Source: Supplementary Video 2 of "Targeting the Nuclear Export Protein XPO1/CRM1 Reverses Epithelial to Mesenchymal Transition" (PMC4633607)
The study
The authors work with human mammary epithelial cells transduced with the transcription factor snail (HMLE-snail), a single-gene model of epithelial-to-mesenchymal transition. They test what inhibitors of the nuclear export protein XPO1/CRM1 do to these cells, using selinexor (KPT-330), KPT-185 and leptomycin B.

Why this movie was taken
It is the selinexor recording in a set of four live videos; the others show cells in DMSO (control), KPT-185 or leptomycin B. Cells were plated at 1x10^6 in a 100 mm dish, grown for 24 h, washed with PBS, then incubated with selinexor for 3 h while being filmed on an EVOS FL microscope, stated magnification 40X. The dose for this video is not stated. It is a single greyscale panel with no fluorescent marker mentioned, so only cell outlines and texture can be read. There are 19 frames; the frame interval is not stated, and no clock or scale bar is visible in the frames seen.

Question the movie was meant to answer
Does the shape of the cells change during 3 h with selinexor and, if so, how and when?

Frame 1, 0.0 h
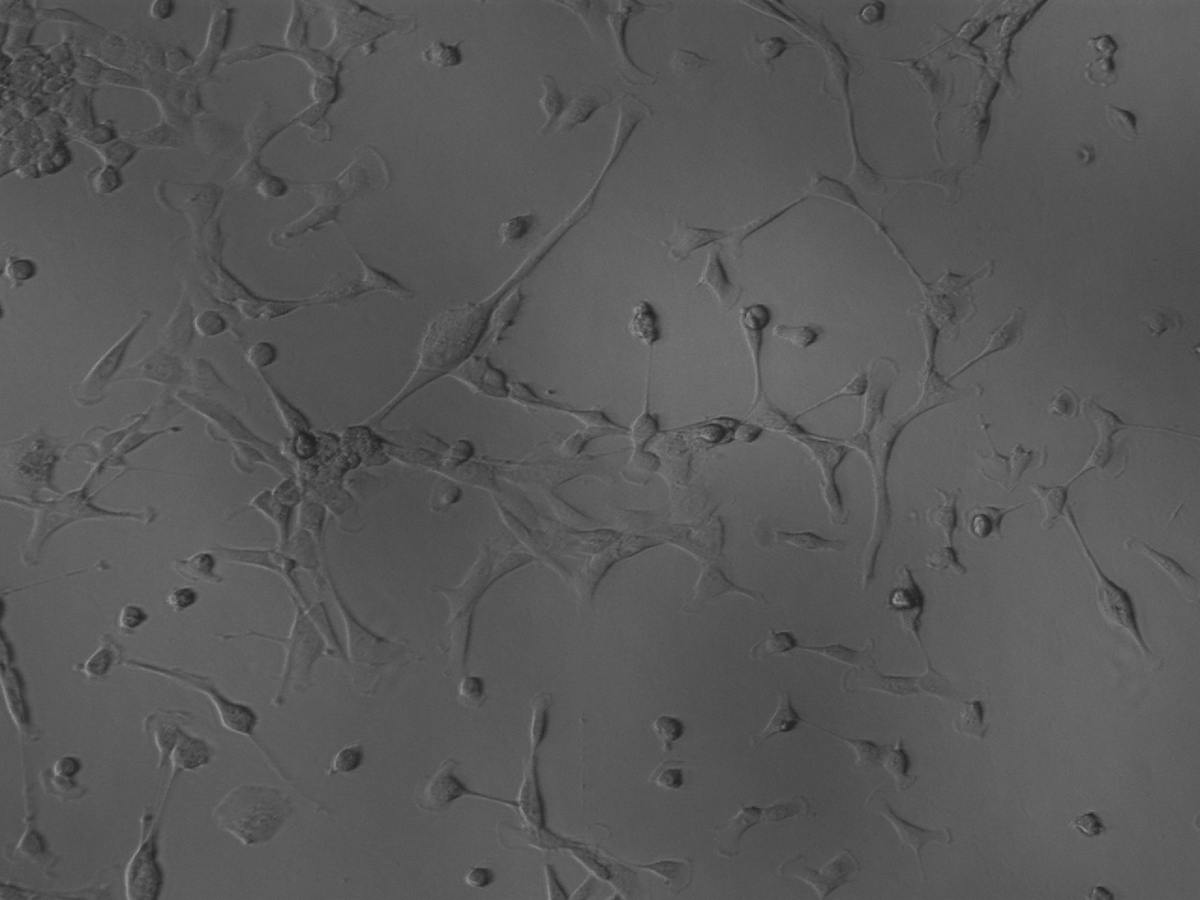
These human mammary epithelial cells have been pushed by snail into a largely mesenchymal state. Snail is known to repress E-cadherin and other junction genes, so epithelial sheets loosen and cells take on front-rear polarity, driven by actin protrusion and by contraction and microtubule support along the body. The first frame fits this: most cells are spindle-shaped or branched and sparsely spread, with long thin processes, some ending in flat fans that are probably lamellipodia. Many touch end to end or overlap in strands rather than forming a cobblestone sheet. The population is mixed, though: a few compact clumps persist, one very large cell sends out a process many cell-widths long, and scattered round cells could be dividing, loosely attached or dying. One granular, knobbly cell hanging on a thin tether looks unhealthy already, so not all later rounding can be blamed on the drug.

Selinexor binds covalently to a cysteine in XPO1's cargo groove, trapping proteins with nuclear export signals, including tumour suppressors and, by other work, snail itself, in the nucleus. The test is whether that changes cell shape within 3 h, through retraction, rounding or a return to epithelial contacts. This frame is the elongated baseline.

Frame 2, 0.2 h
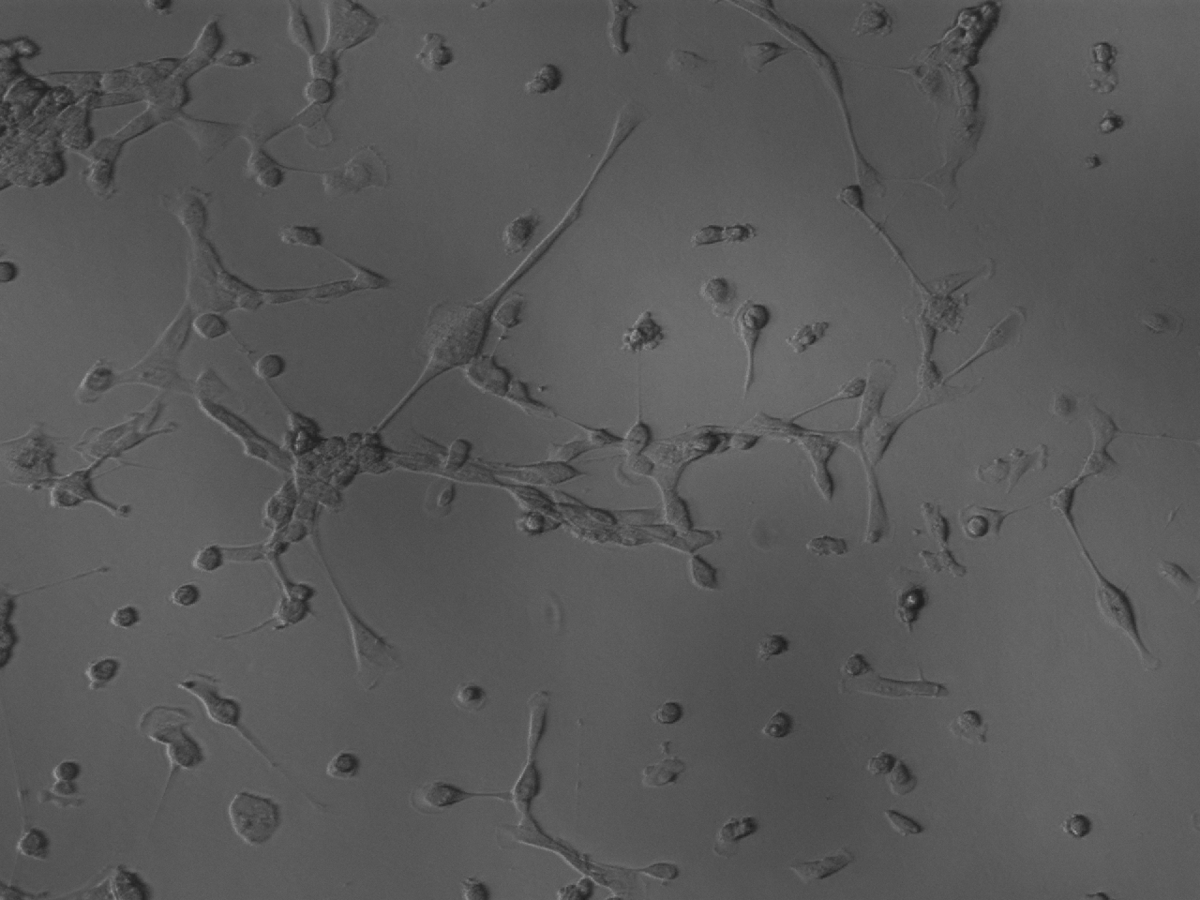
The cells are pulling in: within about ten minutes, contraction is outrunning adhesion and protrusion across much of the population, and the area that cells cover falls by roughly 15%. The overlapping flat cells in the central network have drawn together into a narrow, thicker cord, and their broad lamellae have gone. Several isolated spindle cells are now short or round, and some bridges have parted, including the tail of one stalked cell that now hangs free of the network. The response is uneven, since the giant cell and a few bipolar cells keep their long processes. The tethered knobbly cell is more blebbed, continuing its earlier decline.

Actomyosin tension with release of matrix adhesions probably drives this. The DMSO cells, washed the same way, keep their processes and cords across their first interval, while those in KPT-185 or leptomycin B also retract at once. That makes a simple wash effect less likely and favours an effect of XPO1 inhibition, although each condition is one field and real intervals are not stated. XPO1 block could trap cargo within minutes, but a snail-dependent change in gene expression should take longer, so this is not evidence of epithelial reversion.

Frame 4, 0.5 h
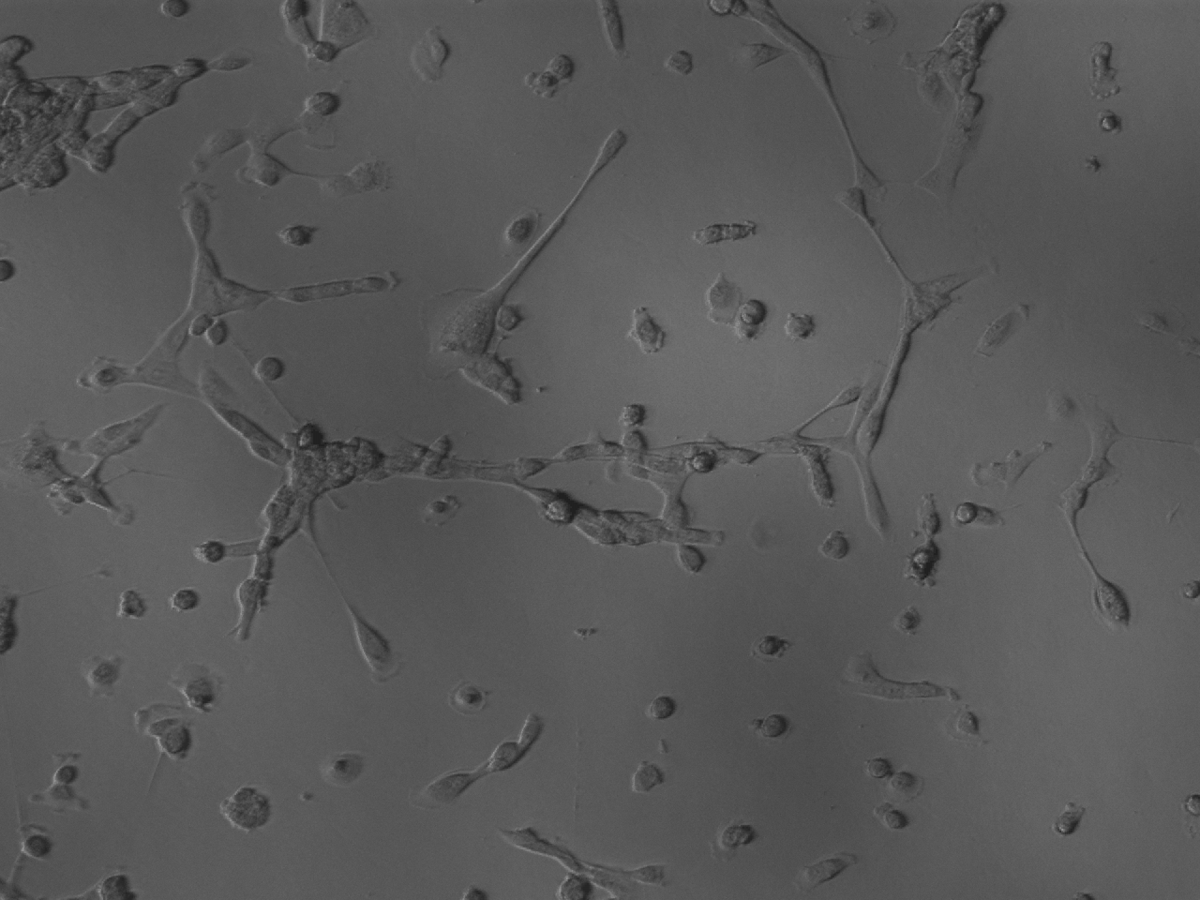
Retraction is continuing, mainly by loss of the weaker end of each elongated cell, so the network is breaking into taut cords and short separate cells. The giant cell let go of the central clump early in the interval; it keeps its opposite process, slightly shortened, and has spread a broad lamella where the lost one began. Its granular neighbours have also parted from the cord and bunched against it. The stalked cell has taken in its tail, a long-tailed spindle cell has rounded, and a lower chain has split. In the right-hand strand, one side cell has detached while the remaining link has pulled straight, as expected under tension.

Actomyosin contraction with adhesion release remains the likely cause, but the new lamella and a few round cells that have flattened show that protrusion and attachment are not globally lost. That argues against simple detachment. Retraction and re-spreading also belong to normal mesenchymal migration, but the DMSO cells keep nearly all their processes over the corresponding early frames, so retraction on this scale is not their baseline behaviour. No epithelial sheet is forming.

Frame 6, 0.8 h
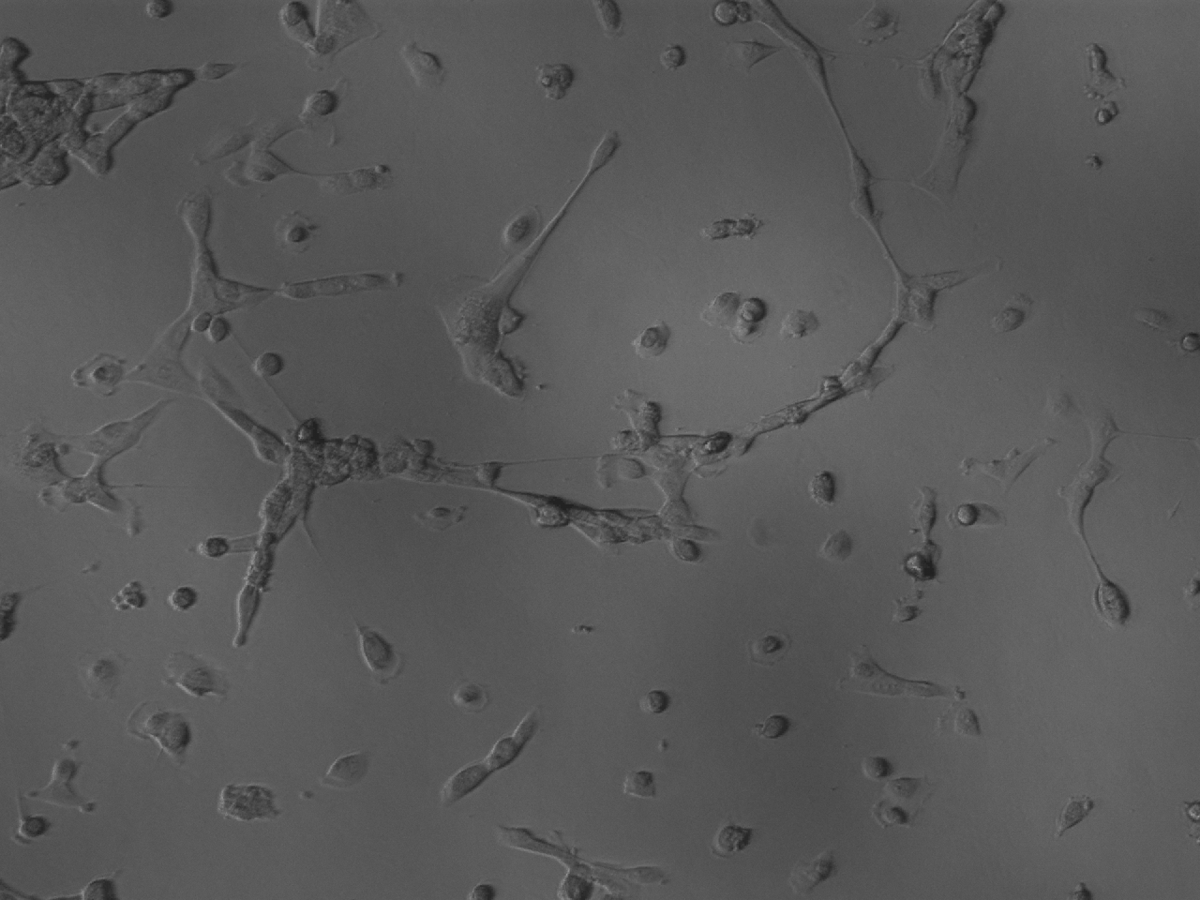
Tension in the network is now pulling anchors loose. In the right-hand strand, the leg that held its corner to the dish released first, and the strand swung inward into a shorter arc. That is what a contractile cord does when an adhesion fails, since it keeps its cell-cell links and takes the shorter path. A granular side cell separated at about the same time and then shortened. Later, the upper bridge of the central cord drew out to a bare thread as its cells bunched toward the middle, and the pear-shaped cell below the clump lost its long tail.

Protrusion continues alongside: bunched cells put out thin lamellae, and several isolated round cells have flattened with thin skirts. The giant cell's new lamella has shrunk, so it was short-lived. Matrix adhesion is therefore being remodelled, probably by actomyosin pull, rather than lost everywhere. The cells are becoming shorter and less polarised, but they form no epithelial sheet. The main cords in the DMSO movie keep their course over the corresponding frames, which favours an effect of selinexor on tension or anchorage, though single fields cannot prove it.

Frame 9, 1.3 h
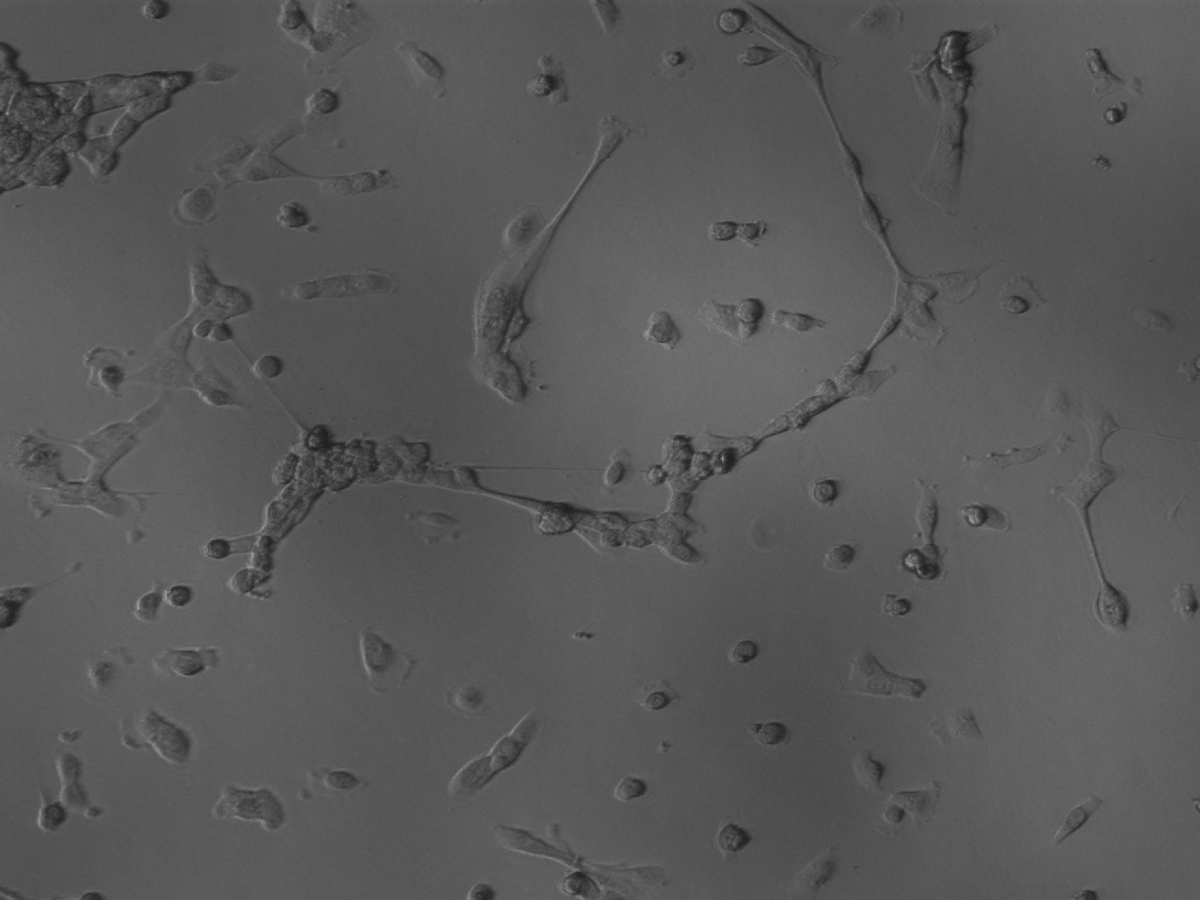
The network is now coming apart at its cell-cell links as well as its anchors. Around 1.0 to 1.2 h the cell bridging the central clump to the branched group let go of the clump and recoiled toward the group, leaving one hair-thin thread. In the same period the rod-shaped cell parted from the branched cell, which shortened. The clump's lower leg pulled in more gradually. At the right-hand junction, flat cells had already bunched into a knobbly cluster by 1.0 h, while one neighbour came free and rounded. Probably actomyosin tension exceeds the strength of these sparse contacts, which snail's repression of E-cadherin would leave weak. Weak contacts alone do not explain the failures, since the same snail-driven cells in DMSO keep their main cords and even a thin tether throughout their recording.

Recovery is also visible: one round cell became a spindle, and a granular cell flattened with a smooth lamella. The giant cell lost its lateral lamella but keeps its long process, whose tip fanned out. Actin protrusion therefore still works, so this is neither uniform rounding nor epithelial reversion.

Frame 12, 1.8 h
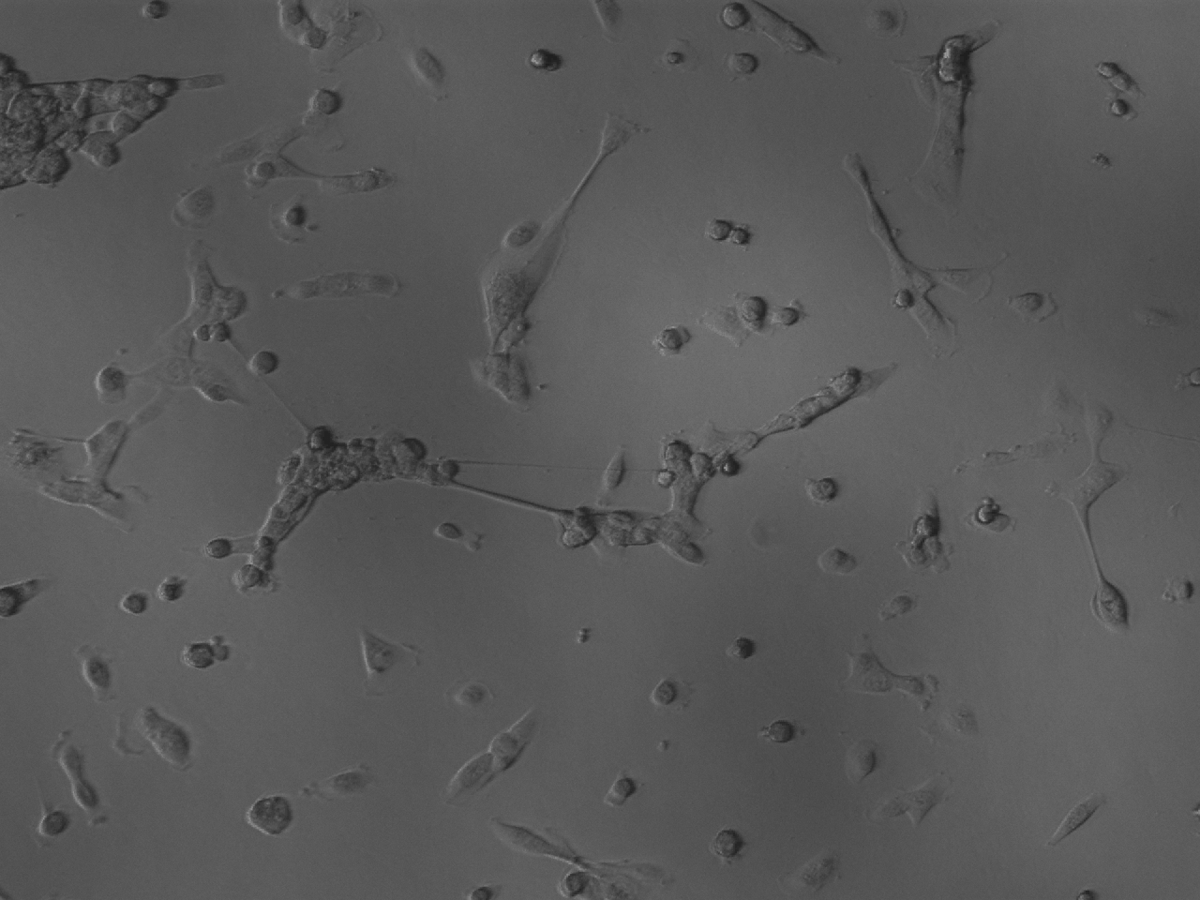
The right-hand strand has failed as a mechanical unit. Its links held, thinning slightly, until 1.7 h; by 1.8 h it had parted both above and below the junction. The upper cell recoiled into a short spindle, the lower cord shortened to a blunt end, and a round cell sits where the lower link had joined. Such abrupt recoil indicates stored tension, probably actomyosin, and the order of the two breaks is not resolved. The junction's flat cells stayed spread, so their matrix adhesions outlasted the cell-cell links.

The central bridge is also narrowing to a bare strand as its cells gather at either end. Elsewhere a broad granular cell became lumpy by 1.5 h, then compact and smoother; contraction, mitotic entry or injury could explain this. Yet the giant cell widened its body into a lamella, and a small cell beside the cord elongated. The corner clump narrowed its internal gap, leaving a small opening, but compaction alone does not show epithelial junctions. Shape loss remains uneven.

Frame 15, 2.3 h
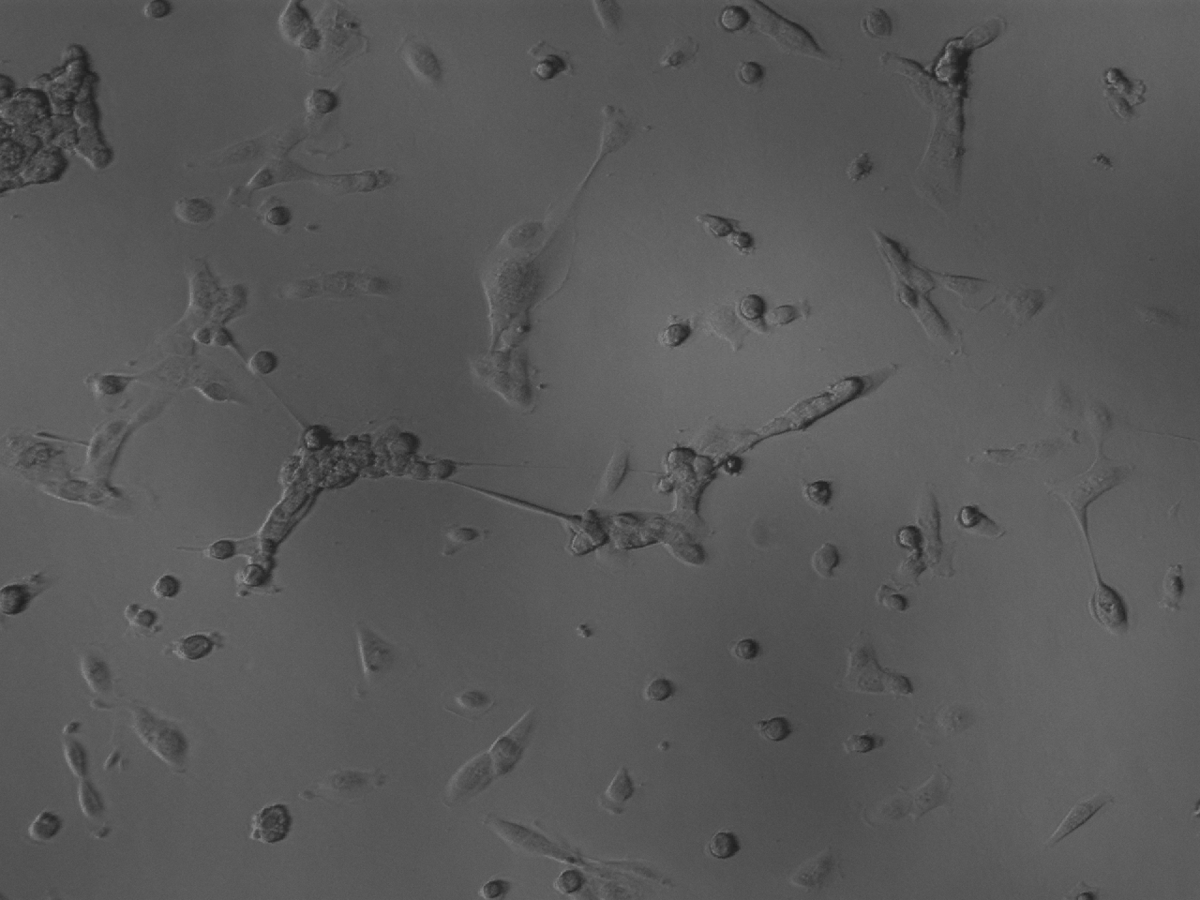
Tension is now released mainly at the edges of the network, while the central bridge still holds but is losing material at its clump end. It stays dense along its middle and tapers toward the clump, so the load is probably being carried by an ever finer strand there. The corner clump's pointed arm kept its outstretched tip through 2.0 h, then its anchor gave way; the arm had shortened by 2.2 h and folded into a blunt, thick border by 2.3 h, closing the gap inside the clump. Cell-cell links held as the matrix attachment failed, as expected for a contractile aggregate, but this alone does not show epithelial junctions. In the branched group right of the giant cell, the end of the long arm balled up at 2.0 h, and by 2.2 h it was left behind as a small granular body, a cell or a shed tail, while the rest recoiled.

A flat oval cell rounded by 2.2 h, and a compact round cell became lobed, probably by blebbing, which could mean injury or strong cortical contraction. Yet several round cells put out points or tails, and the giant cell's process persists. Rounding therefore remains partial and, in some cells, reversible.

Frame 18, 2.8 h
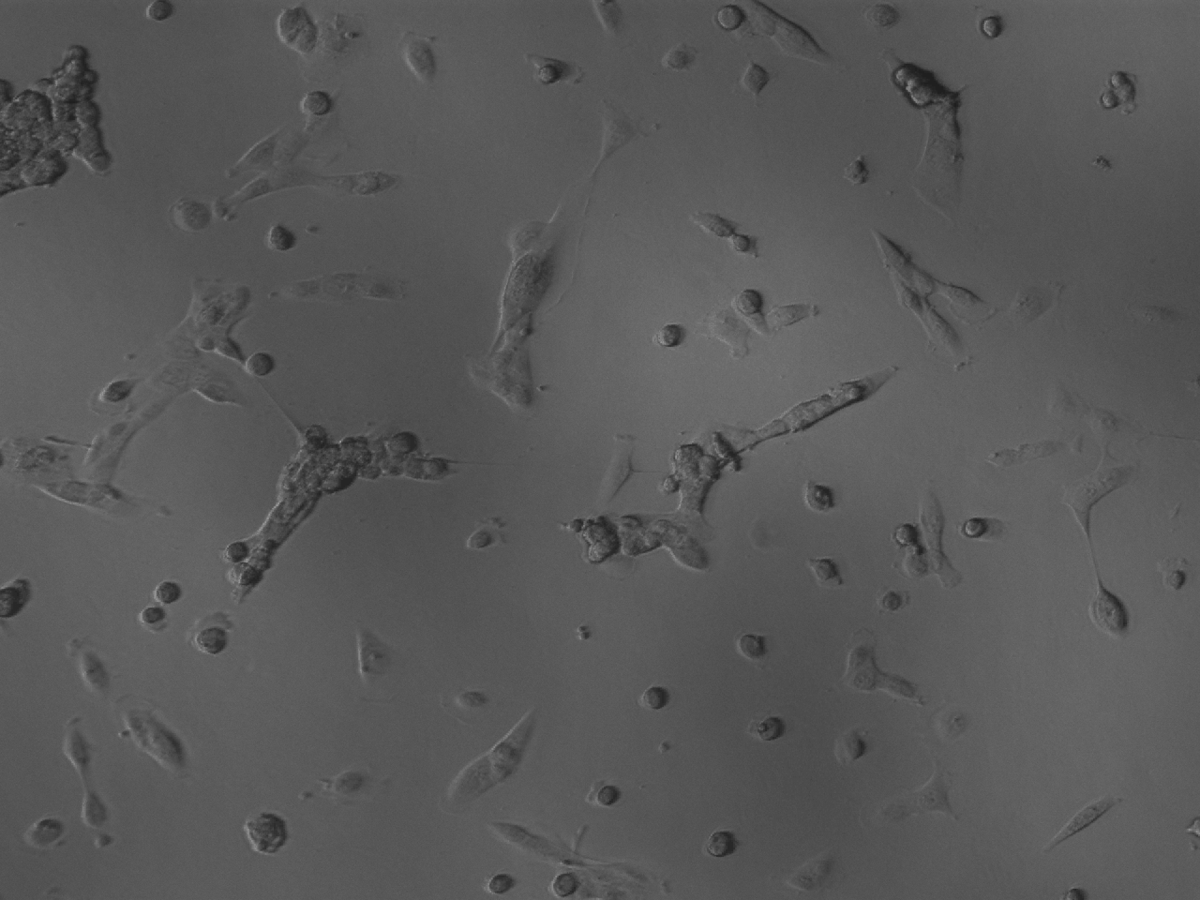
The central bridge has now snapped. Its clump end kept thinning while the rest stayed taut through 2.7 h; by 2.8 h it was gone, leaving knobbly, bleb-like material on the right-hand group and only a short blunt end on the clump. The bridge probably failed near its thin clump end and recoiled toward its thicker end, as a cord under actomyosin tension would. The finer thread beside it remains on the clump, though it can no longer be followed clearly across the gap.

Elsewhere, the upper-right branched cluster drew in its upper arms by 2.5 h and packed into a dense, lobed mass, while its flat lower cell stayed spread. A side cell on the clump's lower leg folded against it by 2.7 h, and the giant cell lost its lateral lamella again but kept its long process. A teardrop cell rounded, yet a round cell near the top became pointed and a small oval one elongated. Contraction still predominates without abolishing protrusion or producing an epithelial sheet.

